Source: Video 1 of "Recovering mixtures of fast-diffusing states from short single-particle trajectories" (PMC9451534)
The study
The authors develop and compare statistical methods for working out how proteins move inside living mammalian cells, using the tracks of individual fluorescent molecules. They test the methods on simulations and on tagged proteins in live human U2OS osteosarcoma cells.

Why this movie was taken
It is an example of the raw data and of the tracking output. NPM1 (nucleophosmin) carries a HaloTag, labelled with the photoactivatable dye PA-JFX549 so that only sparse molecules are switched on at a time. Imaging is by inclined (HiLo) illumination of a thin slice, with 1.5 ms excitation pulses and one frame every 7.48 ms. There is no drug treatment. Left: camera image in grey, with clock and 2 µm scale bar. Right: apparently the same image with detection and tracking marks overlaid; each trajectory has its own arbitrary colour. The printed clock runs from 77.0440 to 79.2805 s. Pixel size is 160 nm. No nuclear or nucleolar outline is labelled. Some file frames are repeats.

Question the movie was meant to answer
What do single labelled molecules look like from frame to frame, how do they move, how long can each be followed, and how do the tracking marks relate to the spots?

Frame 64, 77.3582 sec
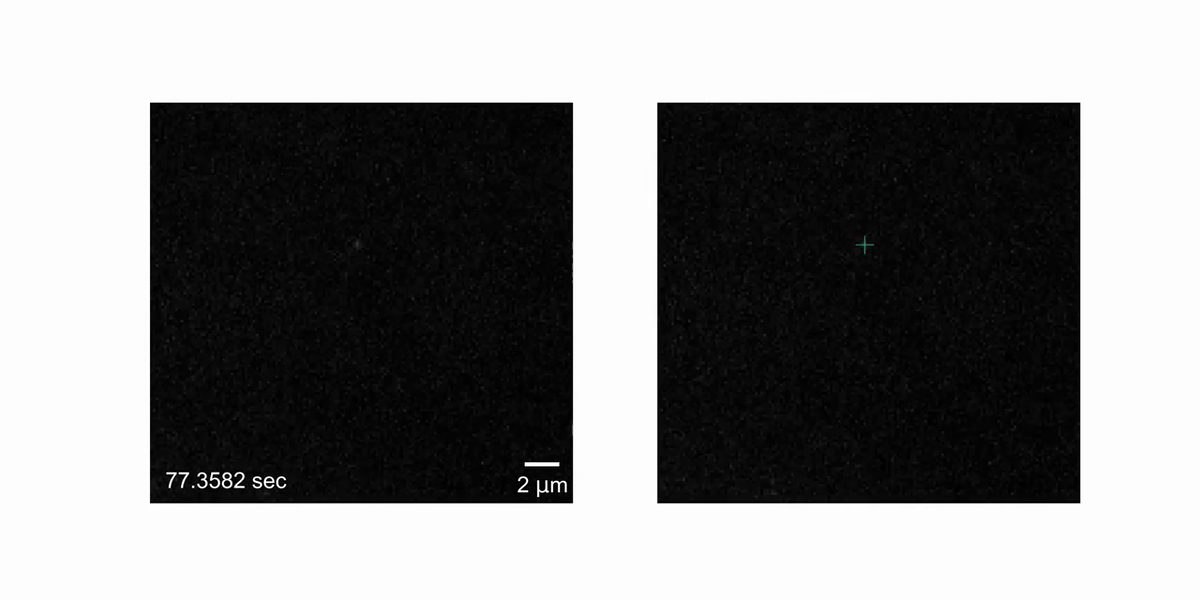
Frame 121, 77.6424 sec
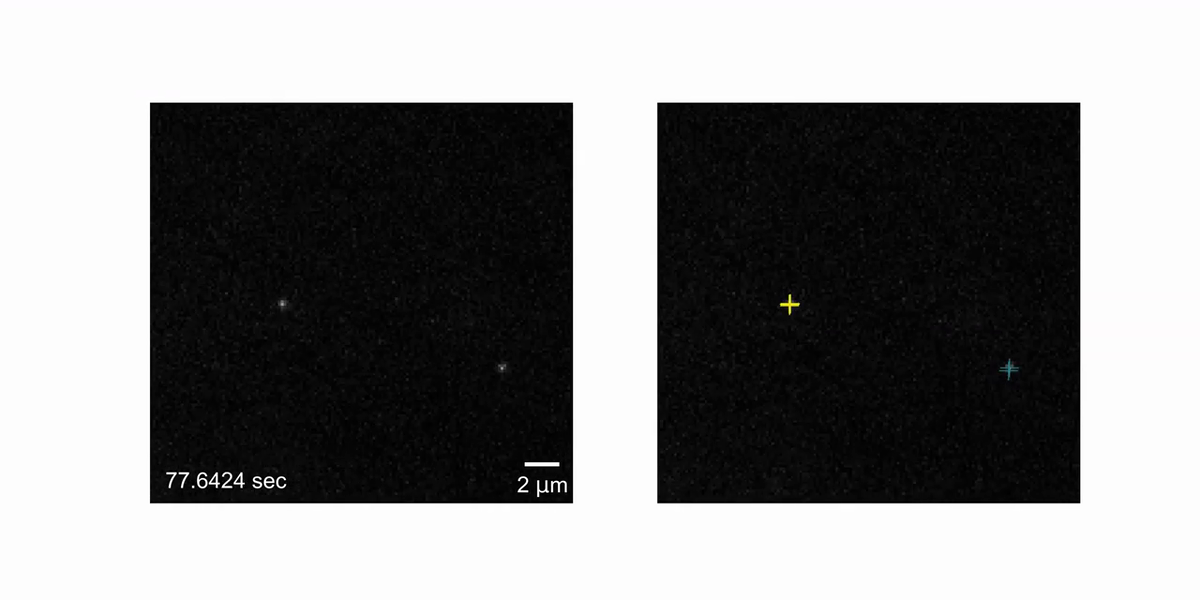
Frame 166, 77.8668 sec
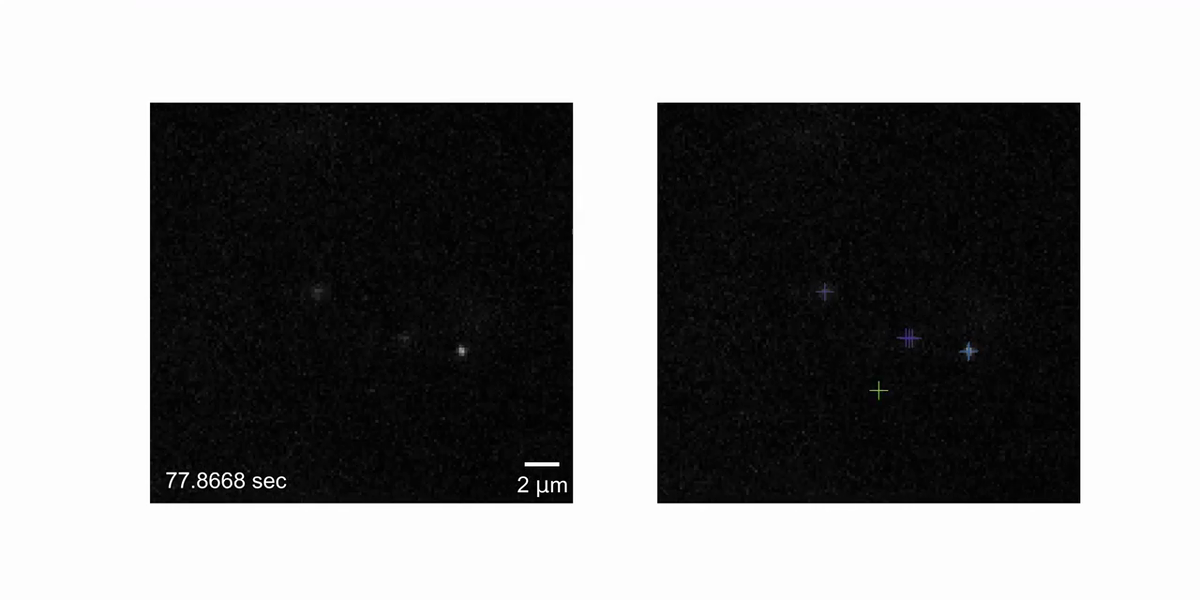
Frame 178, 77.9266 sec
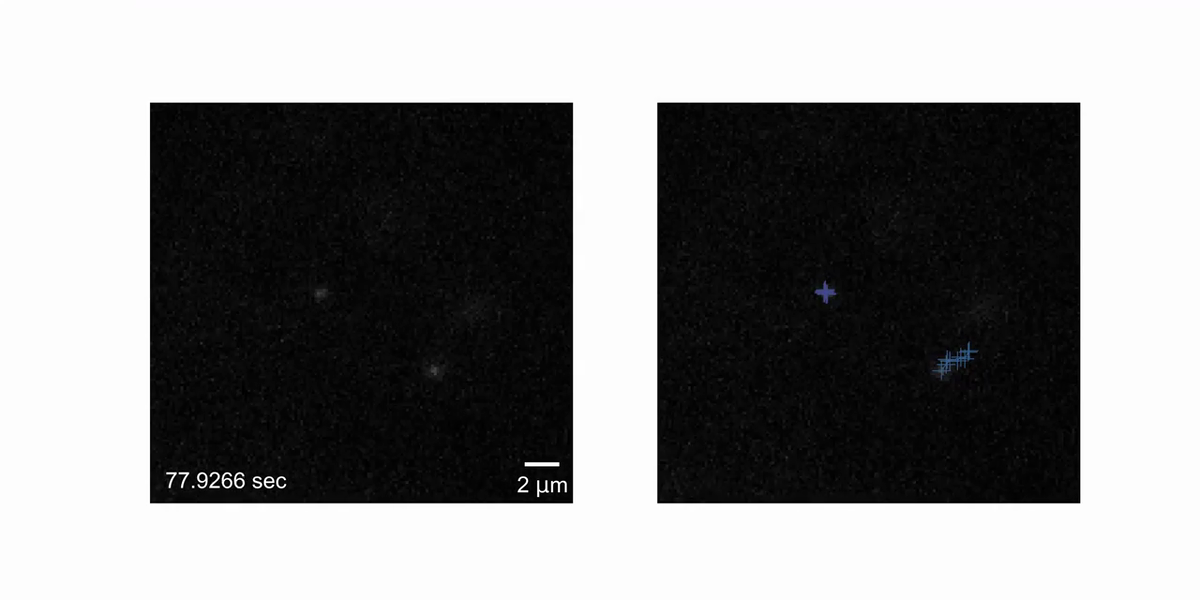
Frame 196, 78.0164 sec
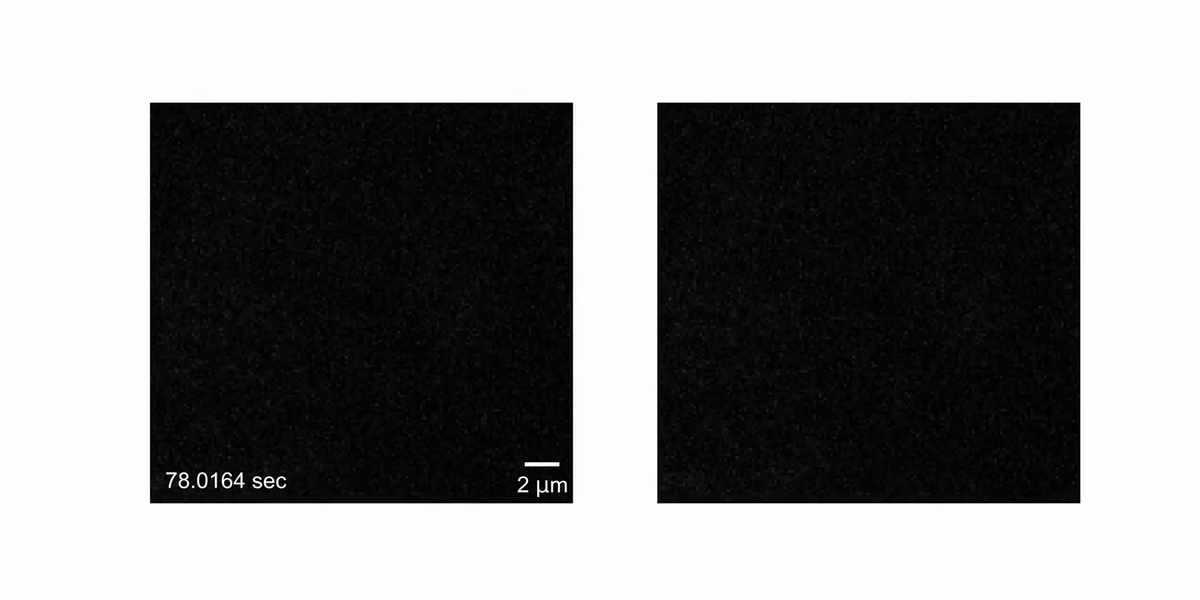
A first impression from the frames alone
NPM1 detections keep returning to one nucleolus-sized patch. Seen across the contact sheets: a patch covering only 1-2% of the field holds spots or glows in more than half of the sampled frames from 205 onward (including 205, 231, 282, 290, 296, 321, 326, 333, 340, 372, 397, 409 and 434). It also holds a diffuse glow at frame 13 and the fast molecule around 178-180. These appearances are often separated by dark gaps, so many are probably different molecules. The notes treat them one by one and say no outline places any of them. Accumulated over time, the molecules may draw their own compartment. NPM1 is known to concentrate in nucleoli, which are a few µm wide, so an NPM1-rich body is the simplest guess. The identity of the patch is inference, and my counts come from sampled frames.

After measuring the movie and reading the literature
Protein molecules bunch in one possible nucleolus
In one two-second clip of one cell, about 12 of 84 single molecules of a nucleolar protein lit up in one 3-micrometre patch where about 3 would be expected, a borderline excess that is probably part of a nucleolus and that the paper's density maps of NPM1 already show.

NPM1 is a nucleolar protein, so in a cell where few NPM1 molecules are lit at a time, their positions should slowly draw the nucleoli. The first reader thought one patch of this clip was already doing so. Two limits come first. No marker or bulk image exists for this cell, so the patch cannot be identified here. And a patch chosen in one half of the clip does not predict the other half: 2 of 38 and 0 of 41 molecules.

What is seen is a borderline excess in one patch of one cell. After removing repeats, the clip has 300 frames. The densest 3 µm circle lies where the reader put it and holds 84 of 462 detections. All 13 late frames the reader named have a detection near its edge or inside; among all 31 sampled frames it is 16. Two linked chains supply 57 of the 84 detections, so molecules must be counted instead. Merging short gaps leaves 12 of 84 molecules in the circle against 2.8 expected. Correcting for the search over all positions gives p=0.02 and 0.006 at the two radii, or 0.066 and 0.033 with a stricter null. Dropping the two long chains leaves p=0.03 and 0.02; dropping single-frame detections gives 0.08 and 0.06; the authors' own marks give 0.125 and 0.024. Interleaved time blocks do predict each other (p 0.0025-0.04), though neighbouring blocks may share a blinking molecule. The authors' compartment-free simulation shows no patch after the same merging, but clusters falsely without it.

A nucleolus is the best guess, at about 65%. The paper's NPM1 maps show patches a few micrometres wide, about four times denser than nucleoplasm, in 15 nuclei, backed by bulk staining. The movie's excess has a similar size, although choosing the peak inflates it. Molecules in the patch were not slower, as nucleolar ones should be; the medians point the other way, with only 9 tracks inside. Chance with a few long-lived or blinking dyes remains a serious rival, at about 30%. The background is not raised at the patch, which speaks against uneven illumination only indirectly.

The general effect is already plotted in the source paper. What is left as new is only that 300 frames hint at it. Another group tracked single NPM1 molecules in HeLa nucleoli. The finding is ordinary. The full recording of this cell, accumulated into a density map, would settle it.

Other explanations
1. Chance plus a few long-lived or blinking molecules, about 30%. For: failed halves test; 57 of 84 detections from two chains; unmerged simulation clusters too. Against: excess stays without those two chains, and interleaved blocks predict each other (p 0.0025-0.04); merged simulation shows no patch. 
2. Uneven illumination or activation, about 3%. For: no direct beam profile was available. Against: median background in the patch is 7.59 against 7.83 ± 0.49 for random circles, 32nd percentile, an indirect check; and 3 µm is narrow for a beam (established knowledge). 
3. A non-nucleolar NPM1-rich zone, about 2%. For: no marker excludes it. Against: the strong patches in Fig 6B are nucleoli. 
Repeated file frames are excluded as a cause, since only unique frames were counted.

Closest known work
Nearest: PMC9451534 (source, opened): same protein, cell line, tag and method, with nucleolar concentration of localizations mapped from longer recordings (15,000-30,000 frames per nucleus). Left as new: only that 300 frames hint at one such patch. 
PMC8942980 (opened): HILO single-molecule tracking of SNAP-tagged NPM1 in HeLa nucleoli; same kind of experiment, but asks about mobility after RPL5 loss. 
PMC5827731 (opened): NPM1 as a phase-separating granular-component protein, mostly in vitro. 
PMC4786410 (not opened, abstract): NPM1 integration into the nucleolus.

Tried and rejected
Unmerged fragments as evidence (p=0.001): rejected, since a simulation without compartments clusters too (p=0.004 and 0.002). Heavier merging with wider radii: excess gone (20 frames/1.5 µm, p 0.11-0.59; 40 frames/2 µm, p 0.21-0.77); this also removes real clusters. With 20 frames at 1.2 µm: p=0.11 and 0.023. Field-wide long-lag pairs: ratio 1.25, p=0.012 beyond 10 frames, not significant beyond 150. Slower motion in the patch: not found with either zone size. A ring shape in the mean image: not claimed; it comes from few long tracks. A check gave no output and was redone in 26 and 27. The p-values come from many related tests and are not corrected across them.

